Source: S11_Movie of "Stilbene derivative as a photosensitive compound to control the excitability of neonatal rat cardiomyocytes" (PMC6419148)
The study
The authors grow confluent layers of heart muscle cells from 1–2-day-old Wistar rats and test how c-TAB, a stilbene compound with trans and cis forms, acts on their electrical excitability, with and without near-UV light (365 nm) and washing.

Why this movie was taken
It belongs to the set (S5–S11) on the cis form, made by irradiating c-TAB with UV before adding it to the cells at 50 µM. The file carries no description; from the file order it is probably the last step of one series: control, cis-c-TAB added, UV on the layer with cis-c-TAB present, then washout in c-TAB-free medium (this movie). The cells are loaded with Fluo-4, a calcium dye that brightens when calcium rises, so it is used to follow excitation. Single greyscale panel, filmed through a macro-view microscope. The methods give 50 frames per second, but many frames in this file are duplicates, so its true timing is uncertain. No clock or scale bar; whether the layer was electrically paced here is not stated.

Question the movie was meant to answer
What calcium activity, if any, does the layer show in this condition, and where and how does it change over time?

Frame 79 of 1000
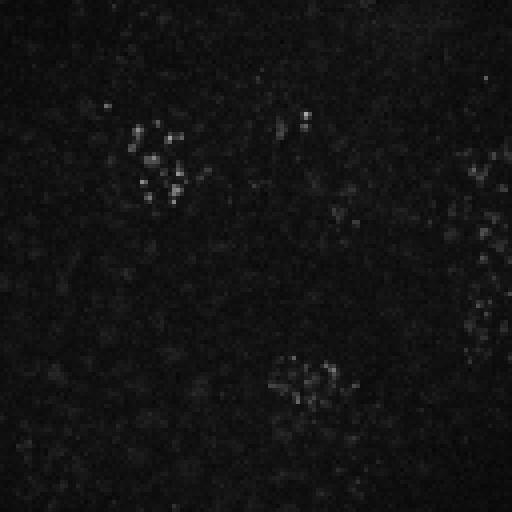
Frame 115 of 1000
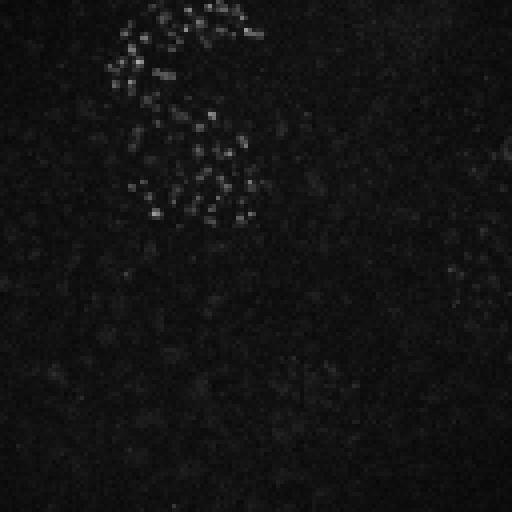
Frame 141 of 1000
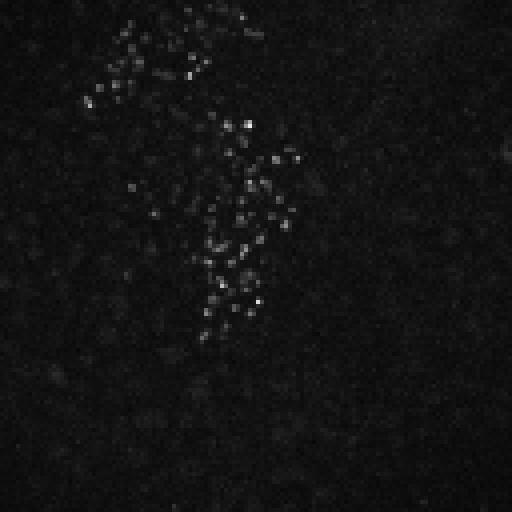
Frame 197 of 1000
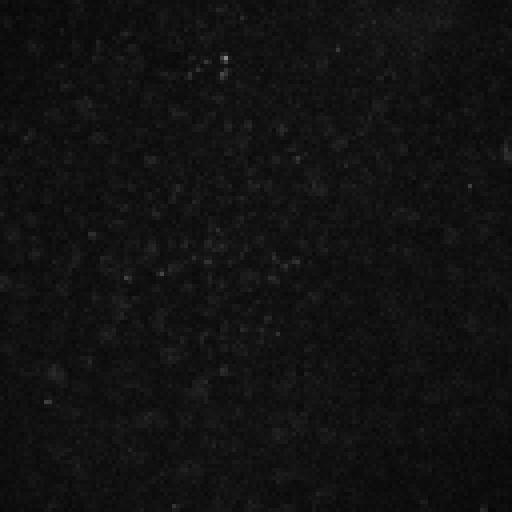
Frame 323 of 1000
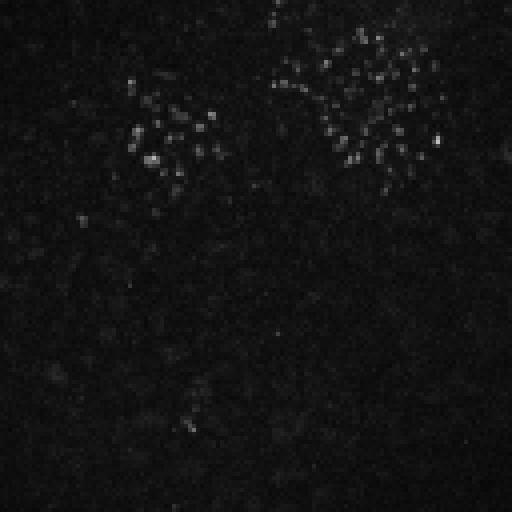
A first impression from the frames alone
The second burst may be partly seeded by the first wave creeping back along the outward flank. Seen: the first wave leaves the upper outward group (79-86), runs down the middle (115-172) and stalls. During the lull the outward flank fires (229), activity shifts upward (257), one side-edge cell higher up lights (286), and the upper outward group begins refiring (286-314). Weak flank activity also precedes this group's onset at 58 (flank cells lit at 1-43) and at 941-963 (edge cells lit at 884-913). The notes say no front led back to the starters, but this weak trail does head toward them. If real, it runs around the same ring as the 705-856 candidate in the opposite sense, so one anatomical circuit could be used both ways. Against it: the elongated starter at 286 lies beyond the last flank cells, and the flank cell that lights alone at 514 is not followed by this group in the next sampled frames. Circuit, delayed echo and chance order cannot be separated here.

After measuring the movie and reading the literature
No visible link from flank to second burst
A faint wave does creep up the side of this heart-cell sheet during the lull, but in the one burst examined the first new cell fired above it, across a strip with no visible activity and before the side-edge cell said to lead to it, so a visible link is absent though a hidden one cannot be ruled out.

What could not be tested comes first: no cells can be blocked or removed in a movie, only one lull-to-burst event is at issue, and only three flank-to-group lags exist. Cause is therefore inferred throughout.

After the drug is washed out, this sheet of rat heart cells fires in slow, broken wavelets separated by lulls. The first reader proposed that the second burst is the first wave creeping back along the side.

The side activity is real. After the wave down the middle (half-rise f134), flank cells fire full calcium transients, low at f216-219, then upward at f242 and f255, and a side-edge cell at f283. The flank may well be a branch of the first wave, although shift tests support this only partly.

The step into the upper group fails. Its elongated starter fires 8 frames before the edge cell supposed to lead to it, with a 95% interval of about 7-9 frames under every smoothing tried. Between flank and starter nothing rises more than 3 grey levels except the rim of one unrelated rhythmic cell, and inserted transients of that size were found in 59 of 60 trials. No chain of visible events joins the two at ordinary speed. The group mostly fills toward the flank afterwards, reaching a flank-facing site at f351, although a dim area at f289 and a weak rise at f306 do not fit a simple downward order.

Speed does not settle it. From 12 of 18 flank events, an unseen straight path to the starter would need no more than the 95th percentile of measured front speed; none fits the median. A hidden path through dim cells is therefore possible.

Other cycles give no support. The flank ran upward twice, and in neither run (0 of 2) was a crossing to the upper core seen; once it ran downward. The lags, 32, 310 and 108 frames, are no tighter than time-shifted data. The upper core began at a different site in each of four bursts.

A local start is the more likely reading. Faint events precede the starter beside it, and one nearby cell fires seven times at near-regular intervals, CV 9%. Yet the starter itself is not rhythmic and leads only one of four bursts, so its automaticity is not shown. Entry from the top or a late flank contribution to the lower border remain open.

The paper says only that excitation was restored, with one patchy map. Delayed detours, shifting foci and wavelets in such layers are already described.

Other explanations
(a) The first wave returns by the flank and starts the burst (reader's claim): about 12%. FOR: middle-to-flank link plausible (largest hop 14 px, 21-22 px when the middle is shifted 20-60 frames earlier, but still 15 px when shifted later); flank fires before the starter; 12 of 18 flank events could reach it at no more than 1.07 px/frame along an unseen path. AGAINST: silent corridor, edge cell late, 0 of 2 upward flank runs seen to cross, the edge cell at f487 not followed by the upper core until about f729.
(b) Late partial contribution to the group's lower border (edge cell f283, (28,44) f289, core f300): about 15%, can coexist with a local start. FOR: chain with largest hop 12 px, like a visible wave used as control (12-15 px). AGAINST: the core has a nearer, earlier neighbour (43,34); shifting the flank by -40 to +20 frames leaves the chain 12-14 px, so it has no discriminating power.
(c) Entry from the top or outside the field: about 20%. FOR: top-border cells fire f237-269; faint (46,6) f259. AGAINST: about 40 px with no visible chain at 1.0 px/frame or less.
(d) Electrotonic spread or conduction through unlabelled cells: calcium imaging cannot see it; overlaps (a) and (c).
(e) File or display artefact: unlikely for the transients; smoothing does not reverse the order.

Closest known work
Nearest, PMC6438583 (opened, passages): rat monolayers with many non-conducting cells; waves blocked at many sites and continuing after short delays along narrow paths; unidirectional block and spontaneous reentry in simulation. Same: patchy, delayed detours. Differs: fibroblast mixtures and stimulation, no drug washout.
PMC4452796 (opened, passages): unstimulated neonatal rat monolayers with shifting focal origins and spontaneous reentry; lower coupling linked to more activation sites. Same: shifting foci. Differs: substrate stiffness.
PMC11351629 (opened, passages): Fluo-4 monolayers with spiral waves and multiple wavelets after hypo-osmotic solution. Differs: cause.
PMC5119821 (opened, passages): simulated microreentry and ectopic activity near the percolation threshold. Differs: simulation.
PMC4807758: search result only.
Left as new: nothing established; only the unproved late flank contribution in one burst.

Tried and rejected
My earlier argument that the signal would have to travel 2 px/frame: withdrawn, since it holds only from the last flank cell; 12 of 18 earlier events allow ordinary upper-range speeds. Chain linking: informative for the starter, uninformative for the lower core, where time-shifted data do as well. Lag test: 3 lags, inconclusive. Middle-to-flank shift test: only earlier shifts worsen the chain. Smoothed difference maps f229-305: no band between flank and new foci. Fraction of activations without a recent neighbour: S11 8-10%, S8 7%; S9/S10 dominated by noise, so no excess of unlinked events in S11 is claimed. Times and distances not converted because timing and scale are uncertain.

